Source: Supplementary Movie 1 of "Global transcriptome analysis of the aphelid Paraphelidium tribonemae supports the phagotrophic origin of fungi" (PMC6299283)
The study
The authors sequence the transcriptome of P. tribonemae, a parasite that feeds inside cells of the yellow-green filamentous alga Tribonema gayanum, across its life cycle. They use it to place aphelids relative to fungi and to compare genes for metabolism, cell walls, phagotrophy and the actin cytoskeleton. Zoospores are the stage released from the algal host; later stages are the cyst on the algal wall and the feeding stage inside the cell.

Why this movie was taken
It shows living zoospores, to go with the analysis of genes linked to cell motility. No gene is altered, and no stain or fluorescent marker is mentioned for it. The frames are greyscale transmitted light, one panel with black side bars; the first and last frames differ in contrast and brightness, so it probably joins several clips. The culture was an enrichment with the alga and also contained bacteria, so not every particle need be a zoospore. Optics, frame interval, playback speed and scale are not stated.

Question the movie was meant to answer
What do the zoospores look like when alive, how do they move, and do their shape and surface change as they do so?

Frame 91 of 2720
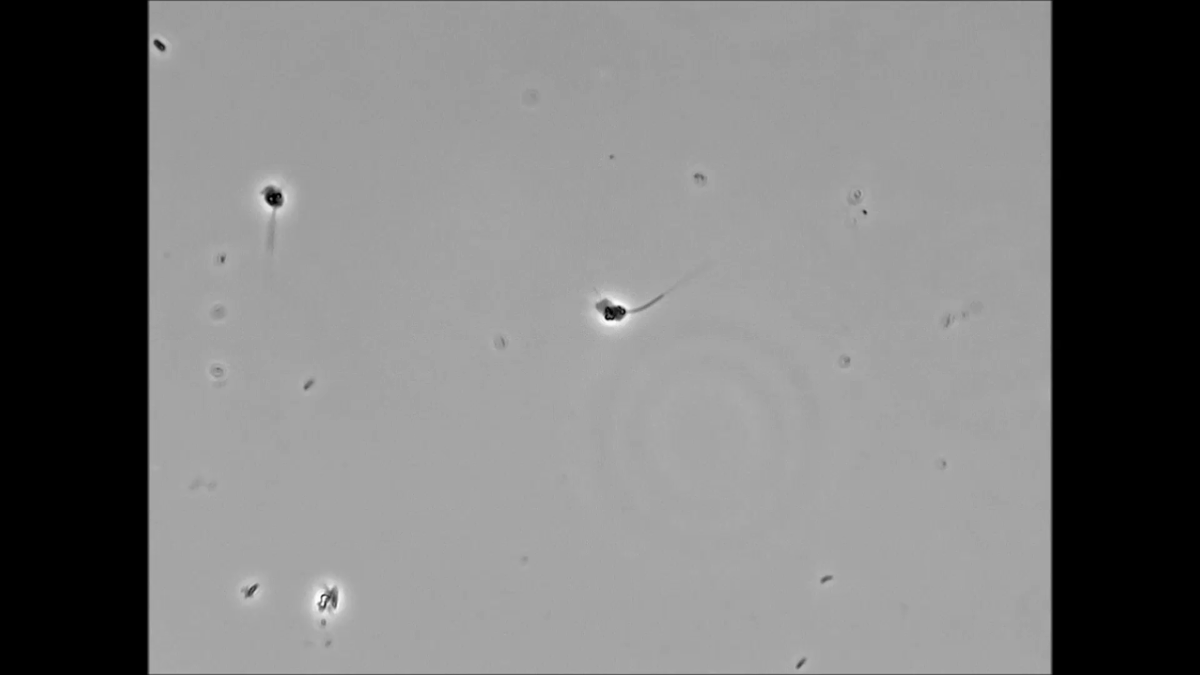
Two aphelid zoospores, the dispersal stage that leaves a spent *Tribonema* cell to find a new filament, are free in the water with no algal host in view. Each is a small wall-less cell carrying one flagellum, seen here as a single tail trailing from each body. In opisthokonts generally, a posterior flagellum driven by dynein sliding along microtubules pushes the cell body ahead of it; *Paraphelidium* zoospores are described as either swimming this way or moving like amoebae with the flagellum immobile (PMC7325670). On the algal wall the zoospore would encyst and then send its contents inside to feed. The movie asks how these two motility systems are used in living cells.

The central zoospore is already not a simple sphere: opposite its flagellum it extends a paler, lobed margin with a hair-thin projection, probably a lamellipodium with a filopodium. The dense, refractile granules in the body are probably lipid reserves, which would fuel a stage that does not feed. Its flagellum narrows abruptly from a thicker shaft to a thin tip, as in the acroneme described for aphelid flagella (PMC3975115). The other flagellum blurs together with the bacteria beside it, so defocus explains it at least as well as beating, and one frame cannot show swimming. The short rods nearby are probably bacteria; the haloed clump at lower left is unidentified.

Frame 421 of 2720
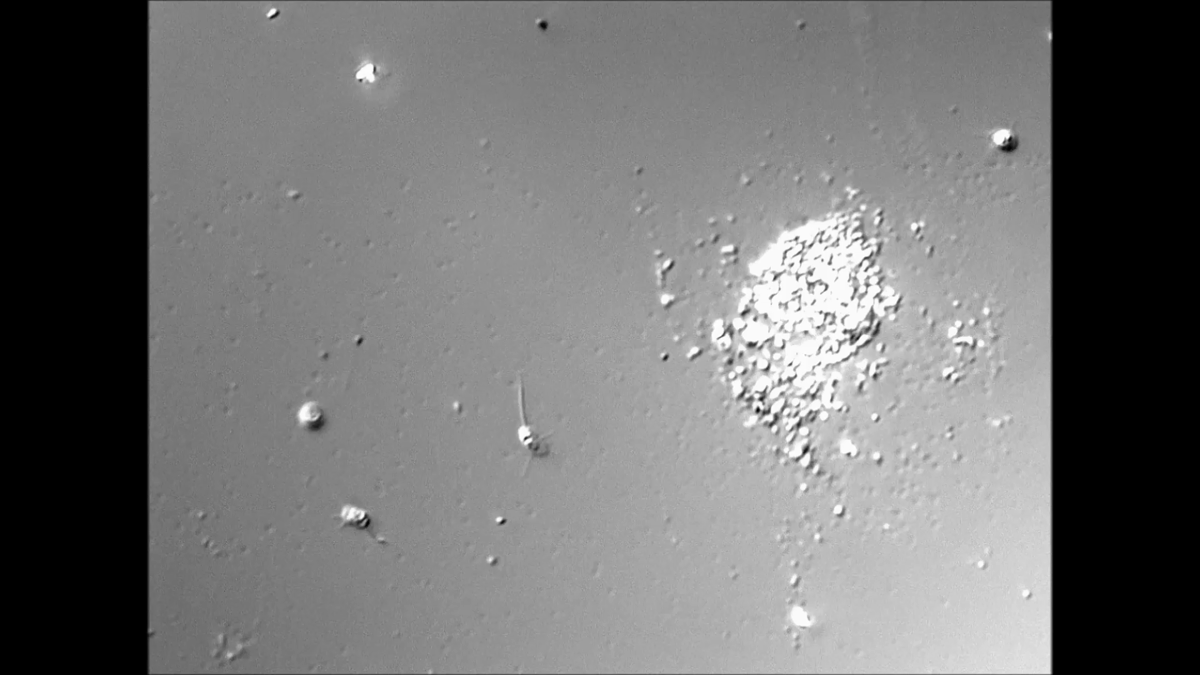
Both zoospores now translocate flagellum-last. They shift several body lengths while nearby bacteria and debris hold their places, so currents are not carrying them. The flagellum swings to new angles and bends, while each body stays near the same focal plane and changes outline; the left cell goes from rounded to oval. Such modest progress suggests crawling or slow surface-associated movement, probably with actin protrusions gripping the glass, though weak flagellar pushing could contribute. Out-of-focus cells that appear and are then gone are probably zoospores swimming past, the faster mode.

The current frame is a different clip, in relief contrast, so the granular mass did not form here; it may be bacteria or debris. In this preparation, a zoospore with a straight flagellum spreads a thin, uneven margin at its opposite end, with fine filopodia radiating from the body. This strengthens the earlier lamellipodium and filopodium reading. A lower-left zoospore, flagellum trailing, also bears short filopodia at its front. A rounder cell has just appeared above it where none was recorded a moment before; it shows no clear flagellum, but so sudden an arrival makes it a zoospore that swam in rather than a cyst.

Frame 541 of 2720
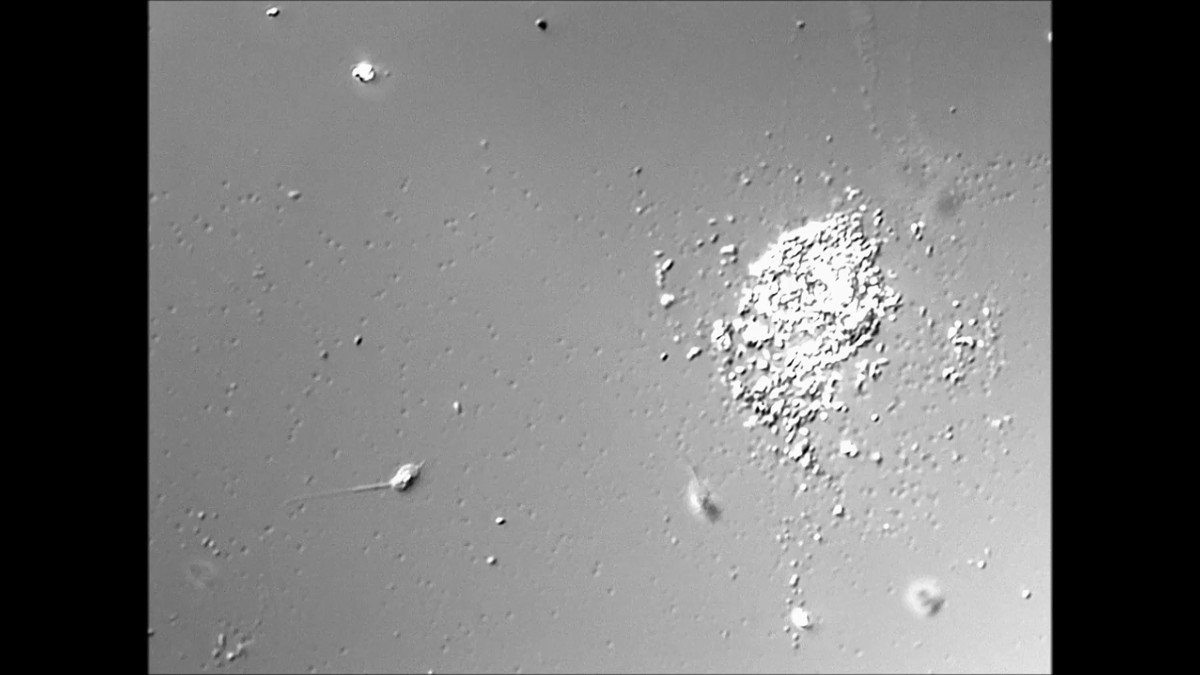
The zoospores switch between slow progress along the surface and rapid travel. The central cell advances less than about a body length between views, its flagellum trailing; then its outline blurs, the flagellum reappears sharply curved, and its place is empty. A defocused tailed cell farther along is probably the same zoospore, now detached and swimming. The simplest reading is that actin-based adhesion is released and dynein-driven flagellar beating takes over.

The lower-left zoospore stays on the surface and reverses. The rounder newcomer draws up against it and is then gone; the cell left behind rounds up with no flagellum in focus and puts filopodia out on its other side, and next it creeps that way with a pointed front, its flagellum now on the side it used to face. It has probably reoriented by moving protrusion to a new side, though with the flagellum briefly lost and two cells in contact, an exchange of identity cannot be excluded.

The upper-right zoospore also reveals a trailing flagellum and leaves the field. The granular mass stays unchanged.

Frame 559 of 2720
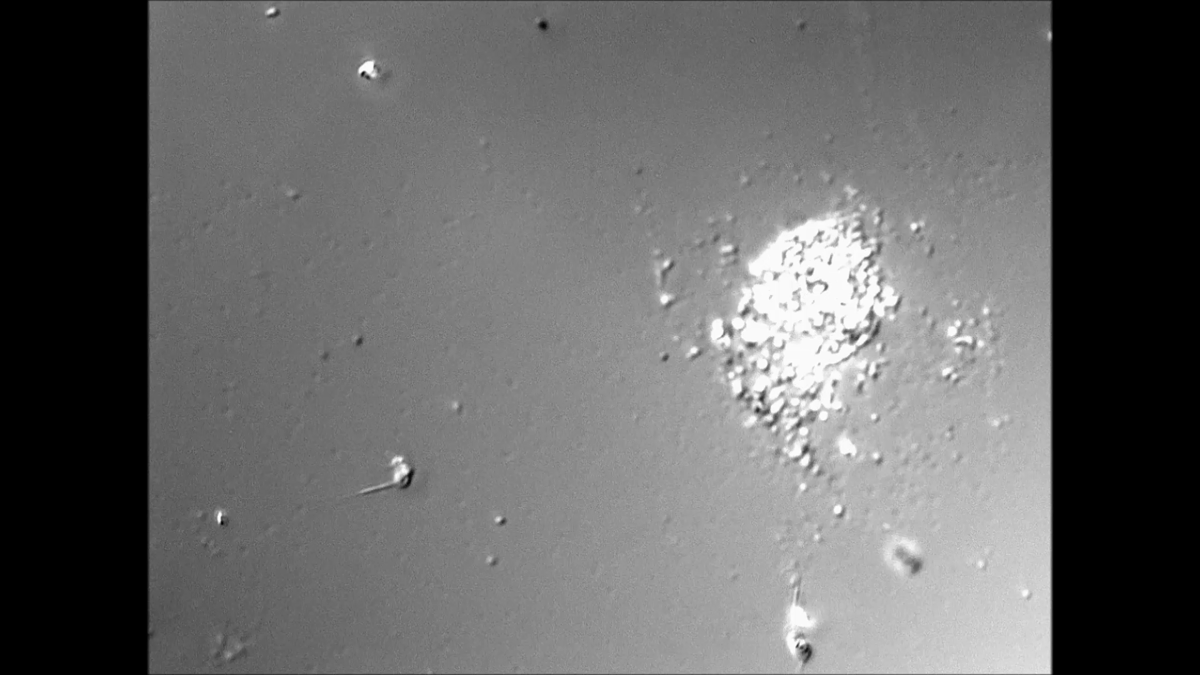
The lower-left zoospore remodels its surface while going almost nowhere. Its pointed front is gone, and a rounded lobe now bulges from another side of the body, which shifts by only a fraction of its length. Actin-driven protrusion is probably being withdrawn at one site and started at another, as in a naked cell probing before it commits to a direction. Its flagellum still points the same way and only looks shorter: the focus has shifted, blurring the bacteria, so its far end has probably left the focal plane.

The defocused tailed zoospore is no longer below the granular mass, and a zoospore now sits beside the bright particle farther down, body ahead and flagellum behind. It is probably the same cell, having swum there in a single recorded step. Only one picture shows it in place, so whether it has slowed or attached there cannot be told. The defocused body nearby shifts about its own width, by weak swimming or drift.

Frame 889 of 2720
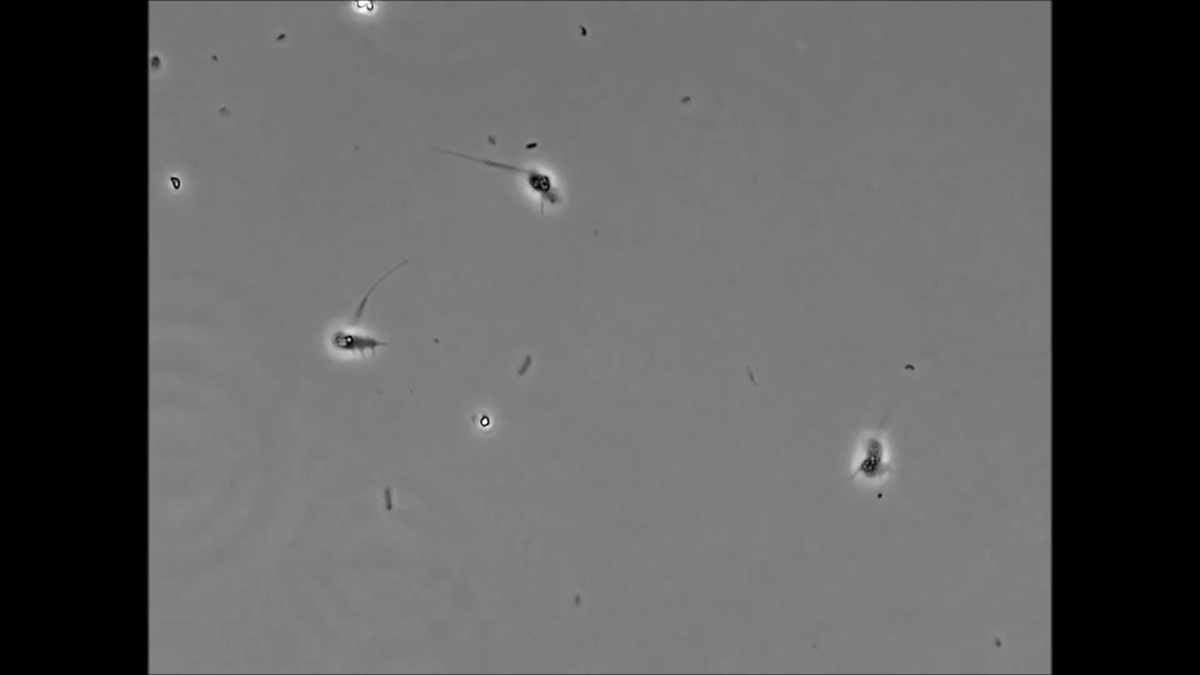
The zoospores combine steady travel with rapid reshaping of the actin-supported surface. After the lower-left cell of the previous clip changed outline again, the recording cuts to another preparation in phase contrast. Here one zoospore, probably the same cell throughout, advances by up to about one body length per recorded step along a curved path past stationary bacteria. Its flagellum swings round to stay behind it, suggesting crawling with steering from the front, though flagellar thrust may help.

Two more zoospores arrive and settle. Each first appears as a defocused body where none was recorded before and comes into focus in the following pictures, so both probably swam down to the glass. The left one, once settled, throws its flagellum from nearly straight into an S and back while its body moves about half its length; dragging would not make such a bend, so dynein can still bend the flagellum of a cell on the surface. It then replaces its blunt front with a tapered protrusion almost at right angles to the flagellum, with fine filopodia along one side. Protrusion is therefore not confined to the pole opposite the flagellum. The right-hand cell already bears thin projections around its granular body.

Both clear flagella narrow abruptly to a thin tip, again like an acroneme.

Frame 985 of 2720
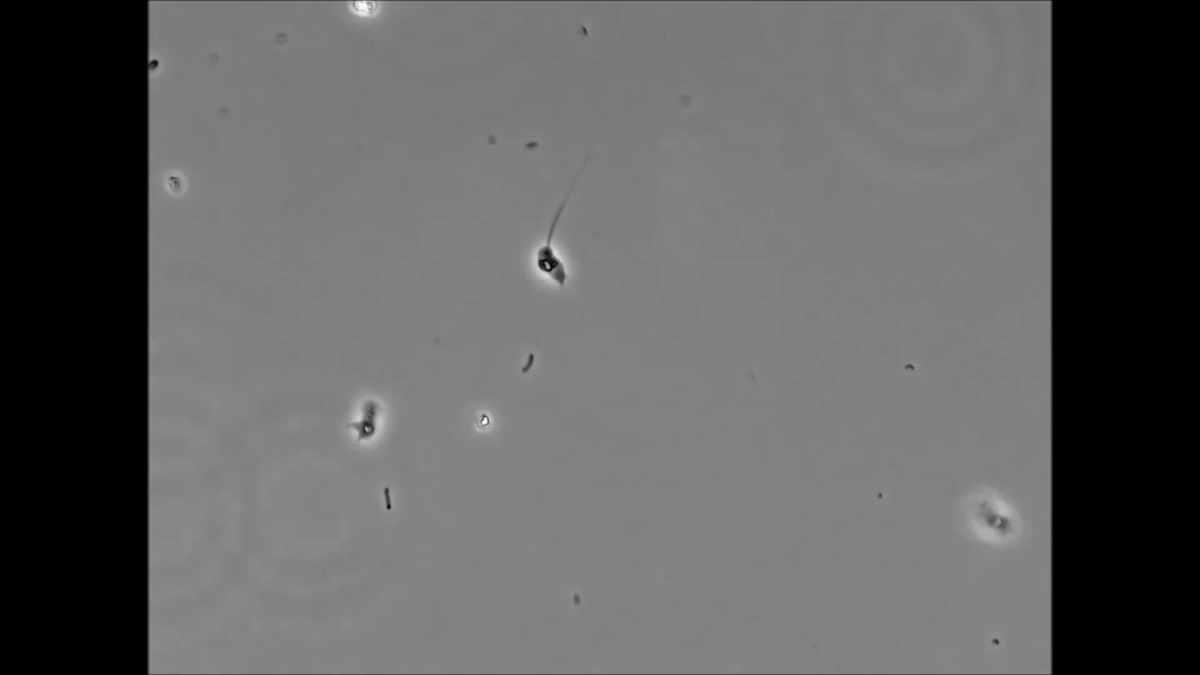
The zoospores appear to crawl by renewing actin-based protrusions, and the side where a protrusion forms seems to set the direction of travel. The left cell withdraws its sideways, filopodia-bearing extension, pushes out a lobe opposite the flagellum and then advances that way by about two body lengths. The right cell extends a lobe to one side before moving toward it, and its flagellum ends up trailing. In the upper cell, lobe and filopodia form, vanish and reappear at new angles while the flagellum swings through roughly a right angle as a nearly straight rod. This suggests the body is turning and dragging it, though slight beating could help.

All three cells jump together at moments when the bacteria change focus, so those steps may be recording gaps rather than bursts. The last step differs: only the right cell leaps and defocuses, its flagellum lost from view, probably because it detached and began swimming. The left cell also loses its visible flagellum, but it keeps crawling speed and still bears projections, so defocus is likelier than flagellar retraction.

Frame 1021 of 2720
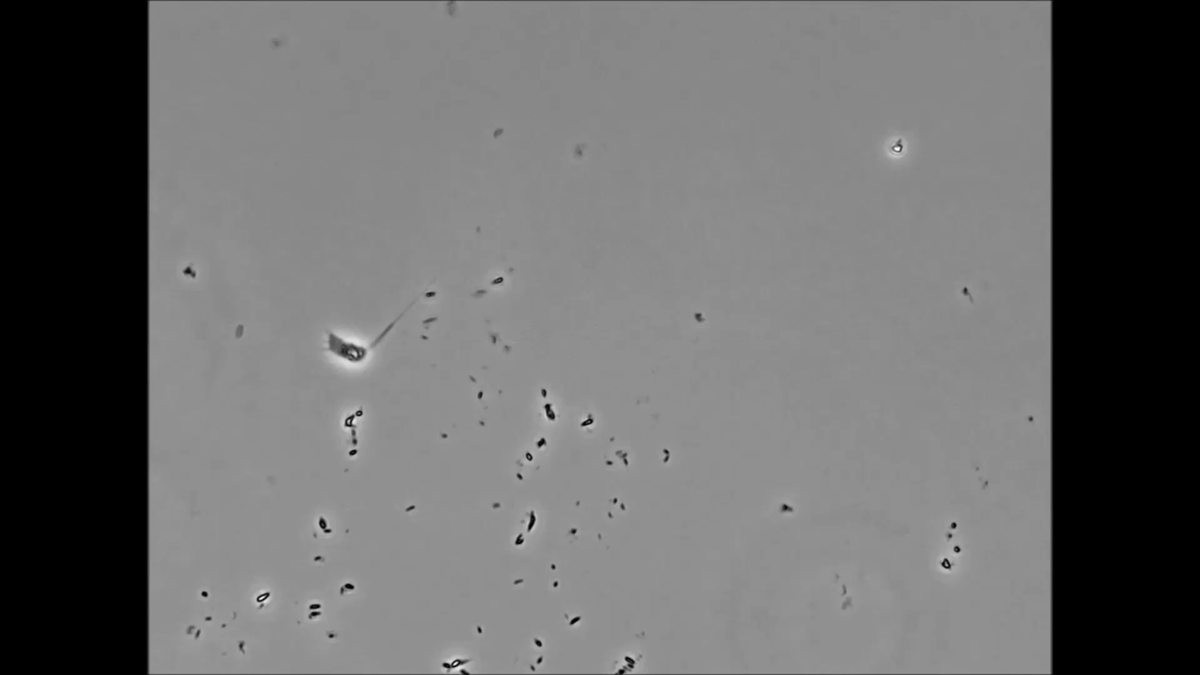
In a new preparation, a zoospore remodels its front almost without travelling. Opposite its flagellum, a narrow tapered extension gives way to a blunt lobe and then a broader, paler margin bearing several short filopodia. The dense granular body stays put among stationary bacteria, though its long axis tilts slightly. Actin assembly has probably shifted from one narrow tip to a wider lamellipodium, as in a naked cell probing its surroundings. Focus also moves from the cell body toward the bacteria, so some of the change could be optical, but the outline clearly broadens. If those bacteria rest on the glass, the now well-resolved margin is probably spreading there too.

The flagellum keeps a straight line and angle, so no beating is evident while the front reshapes. Its thin tip emerging with focus is not growth.

No new picture of the three earlier zoospores came before the cut, so the suspected swimming of the right-hand cell remains unconfirmed.

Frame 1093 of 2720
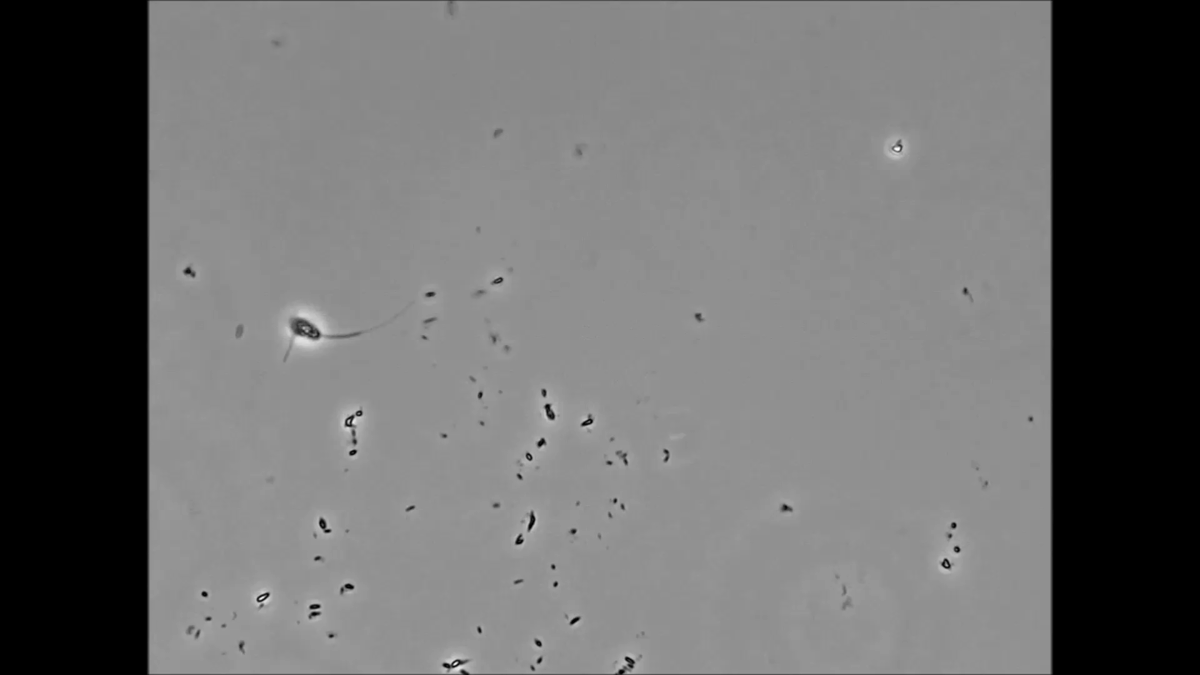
The zoospore turns its spread front into forward travel, then replaces it with a single narrow protrusion. It advances about one body length in the direction the broad margin faced, past bacteria that hold their places. The margin narrows as the cell moves; a short point appears at the front, lengthens into a tapered extension and ends up angled sharply to one side, leaving the granular body compact and oval. Actin has probably been redeployed from a lamellipodium to a slender pseudopod or thick filopodium that probes a new side, though the extension could also be membrane stretched from an adhesion.

The flagellum, straight earlier, now curves: its base has swung with the body while its far end stays near the same bacterium. This fits a flagellum being dragged, perhaps held lightly at its tip, better than vigorous beating, though slow active bending remains possible.

Rounded, defocused bodies appear and vanish far from this cell, one turning as it shifts about a body length. They are probably swimming zoospores above the surface, but no flagellum is resolved.

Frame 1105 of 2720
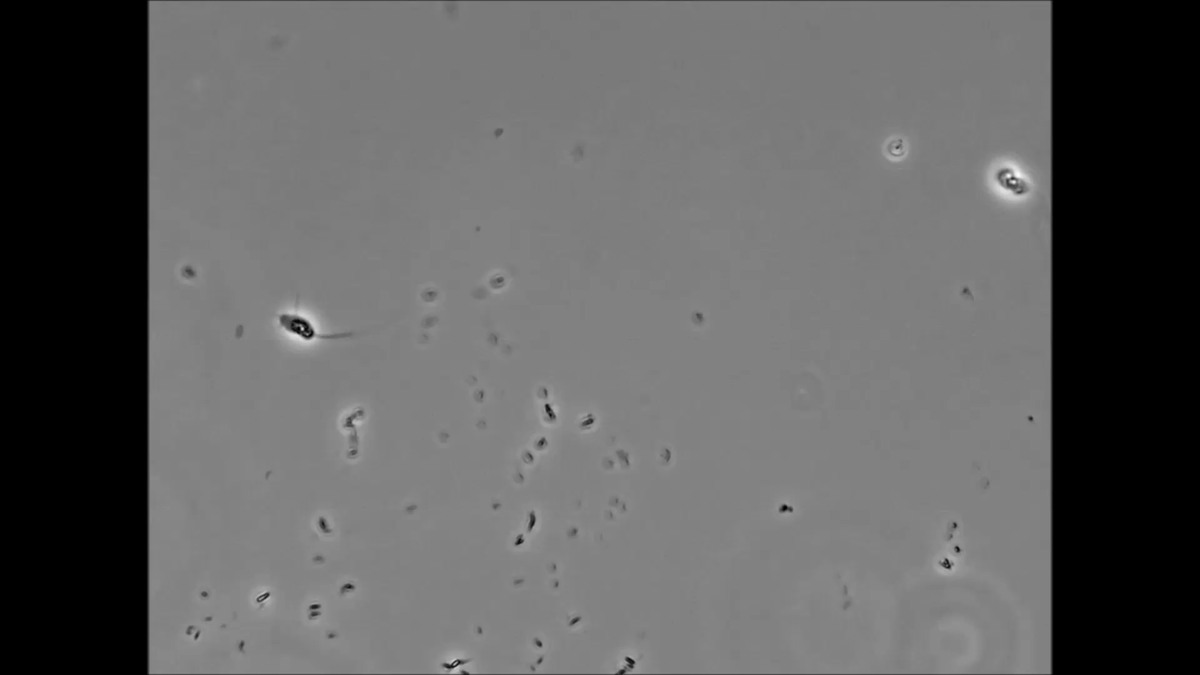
The crawling zoospore has moved its probing to the other flank, while a second zoospore has arrived, probably by swimming. In the first cell, the long extension angled to one side is no longer visible; a shorter, hair-thin projection now stands on the opposite side, and the front is drawn into a blunt point. The body advances only a fraction of its length, so this is again remodelling with little travel, probably actin disassembling in one protrusion and assembling in another. Focus has shifted, blurring many bacteria, so the old extension could be partly hidden; the flagellum's fading far end is likewise better explained by focus than by shortening.

The newcomer is a granular, irregularly lobed body of similar size, near the edge of the field where none was visible before. Bacteria hold their places, so bulk flow is unlikely to have carried it. Its flagellum is not clearly resolved and its route was not captured, so swimming remains an inference, and a recording gap is possible.

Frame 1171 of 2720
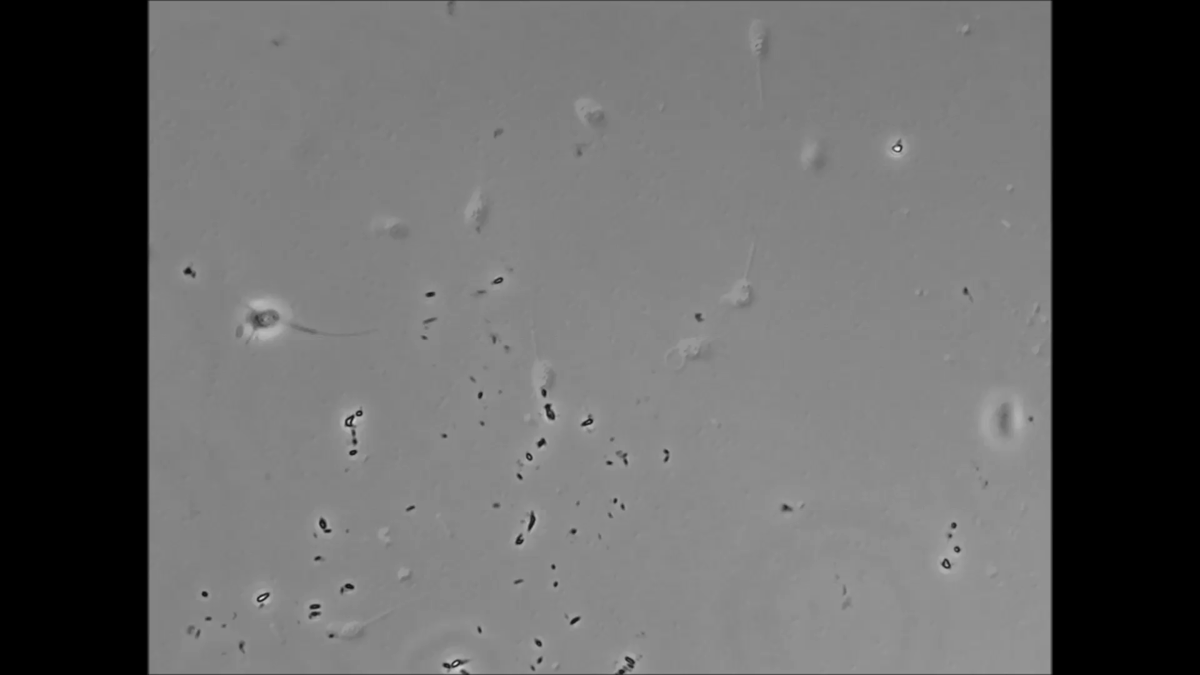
The zoospore remodels its front first and travels second, which strengthens the link between actin protrusion and crawling. Its oval body first holds its place and becomes angular with several short points; the body then rounds up and a broad, toothed margin spreads from one side, after which the cell advances about one body length, flagellum trailing, toward a stationary bacterium. Short filopodia now fan from the leading side, probably sampling or gripping the glass. The flagellum stays gently curved, with no evident beat wave, and its thick shaft gives way abruptly to a thin tip, so that taper is probably structural. Its greater visible length comes from refocusing, not growth.

The newcomer crosses roughly four body lengths between consecutive pictures, passing the haloed particle, and soon leaves view. The crawling cell barely moves in that time and the bacteria not at all, which supports swimming, though its flagellum remains unresolved.

The pale, relief-contrast zoospores did not arrive here: the next clip is dissolving over this one. Several carry straight flagella and one bears a curved loop, but their motion cannot be judged yet.

